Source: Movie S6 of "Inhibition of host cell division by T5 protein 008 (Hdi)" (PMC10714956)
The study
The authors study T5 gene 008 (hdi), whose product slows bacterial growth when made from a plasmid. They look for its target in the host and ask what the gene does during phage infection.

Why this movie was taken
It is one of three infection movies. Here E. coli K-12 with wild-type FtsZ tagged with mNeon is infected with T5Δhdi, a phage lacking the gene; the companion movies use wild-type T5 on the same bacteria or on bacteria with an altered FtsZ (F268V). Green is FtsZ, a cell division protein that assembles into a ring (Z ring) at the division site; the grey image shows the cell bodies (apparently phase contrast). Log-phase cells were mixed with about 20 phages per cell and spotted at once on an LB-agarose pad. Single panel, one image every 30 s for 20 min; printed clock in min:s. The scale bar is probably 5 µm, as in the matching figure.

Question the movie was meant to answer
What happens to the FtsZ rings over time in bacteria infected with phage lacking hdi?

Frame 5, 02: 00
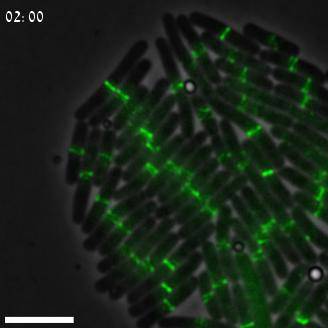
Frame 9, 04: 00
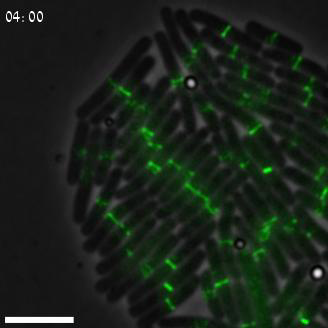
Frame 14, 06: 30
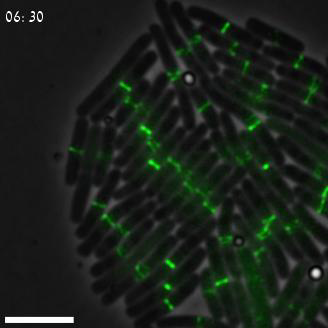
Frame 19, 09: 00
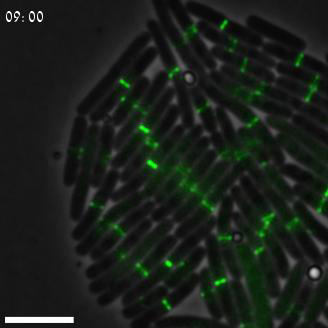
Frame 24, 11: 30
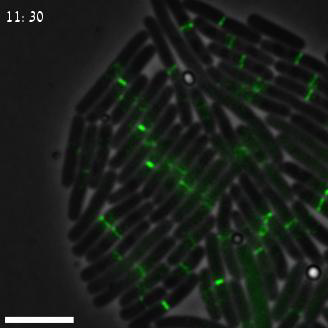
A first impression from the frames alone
Cells keep dividing while they barely elongate: growth and septation seem uncoupled without Hdi. Several cells close a septum and separate (about 07:30-09:00, 11:00, 14:00-15:00, 18:00-18:30), yet the colony outline hardly expands. The earlier rough measurement gave undivided edge cells only 3-17% extra length in 18 min, against about 50% in 16 min for uninfected cells in a separate experiment. Known: T5 shuts down the host within minutes. Inference: phage takeover stops elongation with or without Hdi but leaves already assembled divisomes working, so the cells divide into shorter daughters. Hdi would then act on a process that survives general shutdown, and blocking it might keep the host cell as one larger compartment for phage production. Slow growth could instead come from the pad, temperature or light.

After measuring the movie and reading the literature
Infected bacteria grow slowly while some still divide
In one film of bacteria mixed with a phage lacking the division blocker Hdi, the colony grew at about 40% of the rate of two separately filmed uninfected colonies while 7 of roughly 77 cells visibly finished dividing, but whether division outran growth could not be tested.

The two tests that would settle this come first, because neither succeeded. A division count of equal sensitivity in uninfected film failed: my counter found 2/37 and 4/78 cells separating where growth predicts roughly a quarter. A mock infection on the same pad, with infected cells marked, does not exist in the paper's list of movies. So whether division outran growth, and whether infection caused the slow growth, are untested.

What is seen holds. In this one movie the field grew 0.158 log area in 20 min, against 0.356 and 0.381 in two uninfected movies, by a method that recovers known expansion. Eight cells lengthened 4-19% by hand in 18 min. Seven of about 77 cells clearly closed a ring and separated, with one more probable. Slow growth is not special to the mutant phage: both other infection films gave 0.114 and 0.110.

Does this amount to uncoupling? Growth of 0.144 would supply about 12 divisions among 77 cells, and I saw seven or eight. That gives no sign of excess, but it is a lower bound. Pulling the other way, the same automatic counter gives this movie about four times more separations per unit growth than any other movie. It depends on image contrast and missed divisions in controls, so I do not rest on it, but it keeps uncoupling alive at about 15%. Elongation did not stop: the rate stays at 7-10 x10^-3 per min throughout. Shorter daughters were not measured.

The likeliest account is that infection slows elongation, and cells with mature rings finish dividing when Hdi is missing. In the wild-type film, three mottled, ring-bearing cells grew at about 9-18 x10^-3 per min, so the pad can allow near-normal growth if those cells were uninfected (inference). The comparison cell, one smooth edge cell, stalled after 10 min, yet its refined rate over 20 min was 14.2, which weakens the contrast. Growth was slow from the first bin, which suits a pad or handling effect, and the per-cell stretch measure showed less difference from controls.

The paper reports that rings mostly survive without Hdi and that Hdi prevents division before lysis; Fig. 4 and the supplement text give no growth or division counts for infected cells. The nearest other paper opened, PMC9372555, describes the reverse: filaments in which growth outlasts division.

Verdict: observation confirmed; interpretation cannot be told from these films.

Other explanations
1. Pad, temperature, light or handling slows all cells (about 20%). For: slow from the first bin; no mock film; S1 and S3 were a separate experiment at 1 frame/min with plasmids and arabinose. Against: mottled S5 cells up to 17-18 x10^-3/min, only three cells.
2. True uncoupling, septation outrunning elongation (about 15%). For: the same counter gives main about 4 times as many separations per unit growth as S1, S3, S5 or S7. Against: that counter is contrast-dependent and failed in controls; by eye 7-8 divisions do not exceed the 12 that growth would supply, though this is a lower bound; elongation continues at a flat rate rather than stopping.
3. Only uninfected or late-infected cells divide (about 10%). For: in S5 the cells that keep and close rings are the mottled ones. Against: in main the dividing cells look as smooth as their neighbours, but contrast is low and the mottling score also fell in controls.

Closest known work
PMC10714956 (source, opened): same movies, reports that division is less prevented without Hdi; no elongation or division rates in infection.
PMC9372555 (nearest other paper, opened in passages): T7 and K1F on fluorescent-FtsZ E. coli give filaments with several rings, so growth outlasts division, the reverse of the proposal; no T5.
PMC13423816, PMC3961180, PMC11897509: abstracts only; phage proteins that block FtsZ.
Left as possibly new: only the measured slow growth alongside continued division in T5 infection, in one movie per phage; not found in six searches.

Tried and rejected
Per-cell flow stretch: too noisy, and shows less contrast than the whole-field fit. Mottling as an infection marker: fell in main (4.05 to 3.5) but also in uninfected S1 and S3 (4.8 to 3.8, 4.3 to 3.4). Automatic septum counter: failed its positive control, 2/37 and 4/78 where growth predicts roughly a quarter of end cells. Half-maximum pole refinement: unreliable where neighbours touch. First flow run gave no output. My first version wrote that green fell 10-40-fold in all the other movies; S7 falls only 2.8-fold. It also called uncoupling 'not supported' without weighing the counter ratio.

